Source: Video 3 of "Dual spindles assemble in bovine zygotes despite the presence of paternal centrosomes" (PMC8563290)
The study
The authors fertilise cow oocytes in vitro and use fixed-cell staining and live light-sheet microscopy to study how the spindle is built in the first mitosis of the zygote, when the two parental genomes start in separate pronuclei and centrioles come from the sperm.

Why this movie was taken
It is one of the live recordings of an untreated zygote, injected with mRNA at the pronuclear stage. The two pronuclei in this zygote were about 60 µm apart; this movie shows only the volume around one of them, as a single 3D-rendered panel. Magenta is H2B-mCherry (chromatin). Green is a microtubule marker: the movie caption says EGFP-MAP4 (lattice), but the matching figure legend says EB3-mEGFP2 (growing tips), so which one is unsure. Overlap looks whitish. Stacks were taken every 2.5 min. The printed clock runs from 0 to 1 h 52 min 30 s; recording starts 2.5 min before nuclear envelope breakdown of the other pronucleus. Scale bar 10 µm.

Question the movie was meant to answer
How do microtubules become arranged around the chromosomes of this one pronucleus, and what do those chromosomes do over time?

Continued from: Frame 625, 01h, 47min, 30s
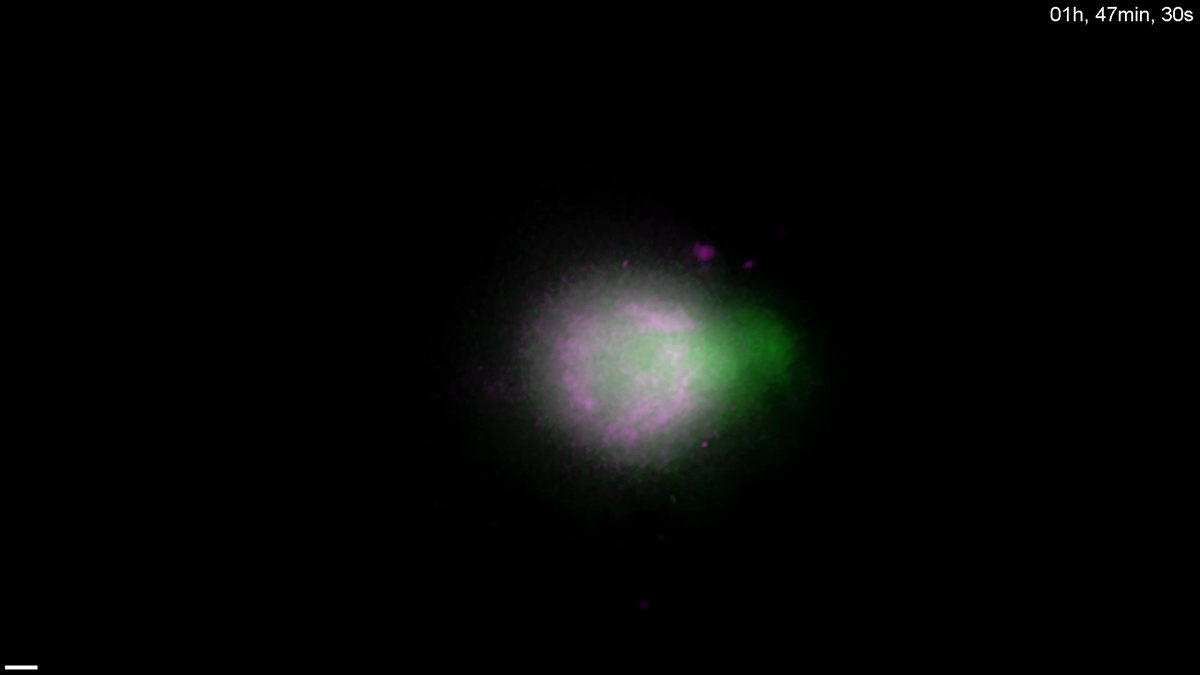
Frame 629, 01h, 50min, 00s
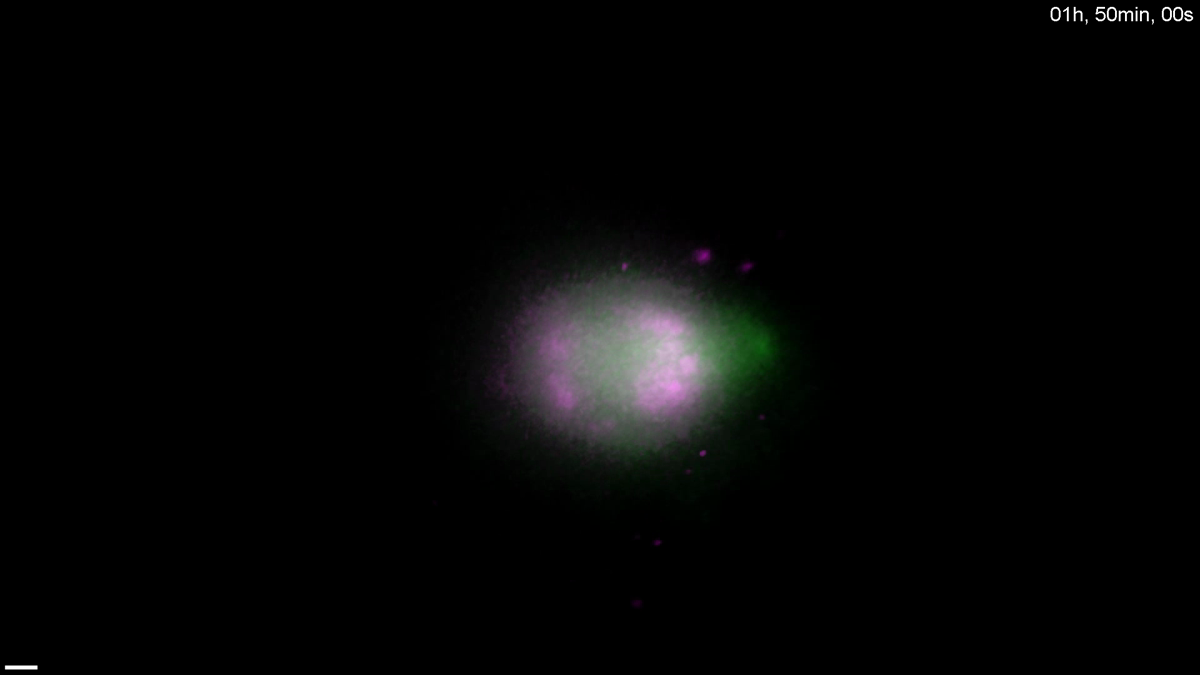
The chromosomes are now in anaphase beyond reasonable doubt, with sister chromatids gathered into two sets on opposite sides of the spindle's middle. In 2.5 min, the chromatin that joined the two arcs along the sides has largely cleared, and H2B has gathered into a dense mass toward the focused pole and a fainter one toward the unfocused half. Weak H2B on one flank could still be lagging chromatids. The unequal brightness probably reflects depth or packing, so it does not show unequal segregation.

The sets have moved from about 26 to about 31 µm apart, mostly because the far set advanced, while the near one stays just under 30 µm from the pole. With the near distance unchanged, this step looks more like spindle elongation, or chromatid movement within the unfocused half, than like shortening toward the focused pole. Microtubule signal persists between the sets without a distinct midzone band, while the near half-spindle and pole weaken, perhaps as microtubules disassemble.

The outlying H2B pieces barely move while the pole and the far set shift by several micrometres, so they follow neither set. One lies where the unaligned piece was last followed and may be an unattached chromosome.

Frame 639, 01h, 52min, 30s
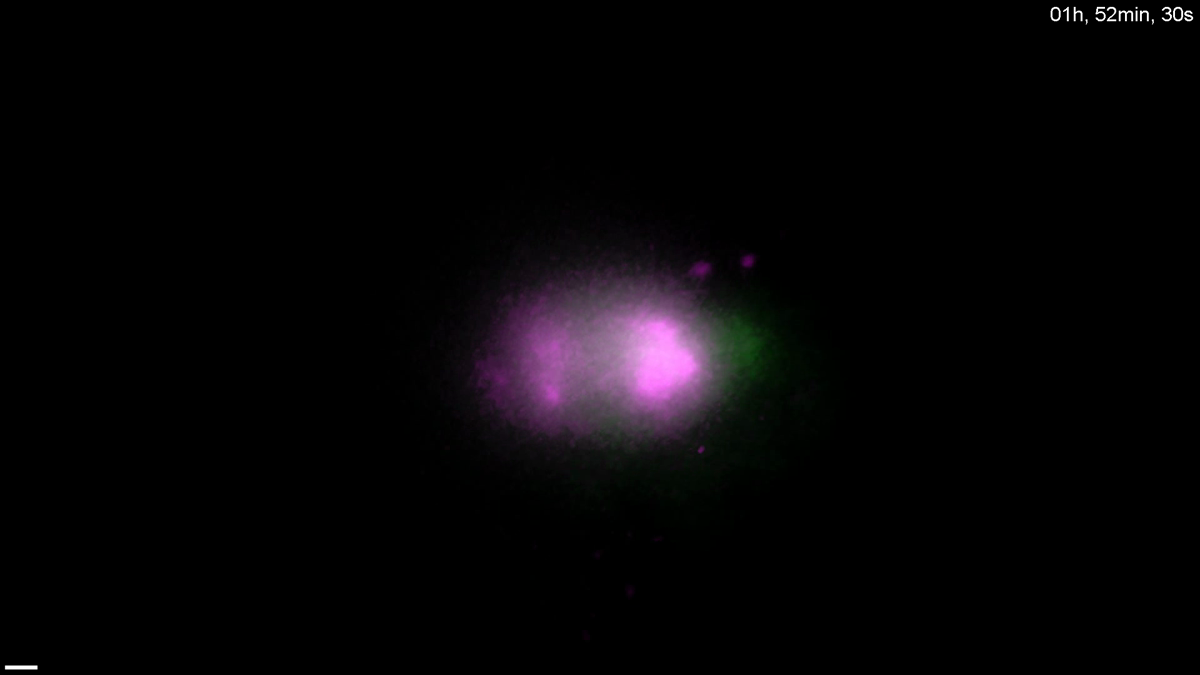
The chromosomes of this one genome now appear to be in late anaphase, with two chromatid sets held apart at opposite ends of a fading spindle. H2B near the focused pole has condensed from lumps into one dense mass, while the far set stays broad, with a weak patch trailing outward. The likely centrosome may gather its set more tightly than the unfocused half can, although depth could add to the difference. H2B brightens in both sets, so imaging may contribute too.

The sets are no farther apart than 2.5 min ago, still about 31 µm between their densest parts, so separation has slowed and the change is mainly compaction. The flank between them is clearer, weakening the case for lagging chromatids. Microtubule signal drops between the sets and at the pole, which keeps about the same distance from its chromatin, probably as spindle microtubules disassemble; no midzone band is resolved.

Recording ends before nuclear reformation or cleavage, but this genome apparently built a bipolar spindle and separated its chromatids without close contact with the other pronucleus.

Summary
In this cow zygote, one parental genome assembles its own asymmetric bipolar spindle. Its pronucleus starts rounded, with no visible internal microtubules. A microtubule focus, probably a centrosome, brightens beside it by 12.5 min. The microtubule marker floods the pronuclear volume between 17.5 and 20 min, so the envelope probably breaks down then, and H2B is compact by 25–27.5 min. Microtubules form a wedge from the focus by 37.5 min. A second, unfocused half appears on the far side from about 42.5–45 min, as chromosomes congress between the halves. The whole spindle moves toward the cortex, focused pole leading.

By 1 h 15 min the focused half tapers through a neck to its pole. At 1 h 35 min, with the clock stopped and the volume turning, the chromosomes form a ring-like metaphase plate about 50 µm from that pole. Anaphase starts between 1 h 40 min and 1 h 42.5 min. H2B then resolves into two masses, about 26 µm apart at 1 h 47.5 min and 31 µm at 1 h 50 min and 1 h 52.5 min, while the pole moves inward and microtubule signal falls. The likely mechanism combines centrosomal organisation with chromatin-driven nucleation.

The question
The movie answers this clearly for the sequence and partly for the mechanism. Microtubules go from an external focus (12.5 min), to a one-sided wedge (37.5 min), to a two-sided spindle with one sharp pole (52.5 min to 1 h 15 min). The chromosomes compact, congress and form a ring around microtubule signal, shown best by the turning views at 1 h 35 min. They then segregate into two sets (1 h 50 min and 1 h 52.5 min).

The genome therefore builds and uses a spindle without close contact with the other pronucleus. Companion Video 5, whose brightness changes match so closely that it must show the same zygote, contains a second spindle around the other genome. Other work also describes independent parental spindles in cattle zygotes (PMC9528162). The frames cannot establish where microtubules nucleate, whether the focus contains centrioles, or whether each chromosome divides correctly.

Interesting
One spindle half has a focused pole and the other none, from any angle at 1 h 35 min. In the companion movies the other genome's spindle also has one sharp pole, so the zygote's two centrosomes may have been shared out, one to each genome. A single centrosome may suffice for bipolarity, with chromatin and motors building the other half. The asymmetry is fairly certain, its cause less so. Centrin and γ-tubulin labelling, centrosome ablation and RanGTP inhibition would test it.

This pronucleus probably broke down about 15–17.5 min after the other, which broke down at about 2.5 min, yet both spindles begin anaphase between 1 h 40 min and 1 h 42.5 min. Entry may be timed locally, perhaps by Cdk1 activity or centrosome proximity, while a shared cytoplasmic signal such as APC/C activation sets anaphase for both. Confidence is moderate, from one zygote without an envelope marker. A lamin or nuclear-import reporter and a Cdk1 sensor covering both pronuclei would test it.

In Video 5, after this recording ends, the cleavage furrow appears to pass between the two spindles, leaving both chromatid sets of each genome in one cell. Whole-genome missegregation has been linked to separate parental spindles in cattle (PMC9528162). Confidence is moderate because this side of the zygote is blurred; genotyping the daughter cells would test it.

A small H2B piece lies off the plate at 1 h 35 min and seems to stay outside both sets through anaphase. The spindle checkpoint may tolerate an unaligned chromosome, risking aneuploidy, but confidence is low because its identity is unclear. Kinetochore and Mad2 tracking, then sequencing of daughter cells, would test it.

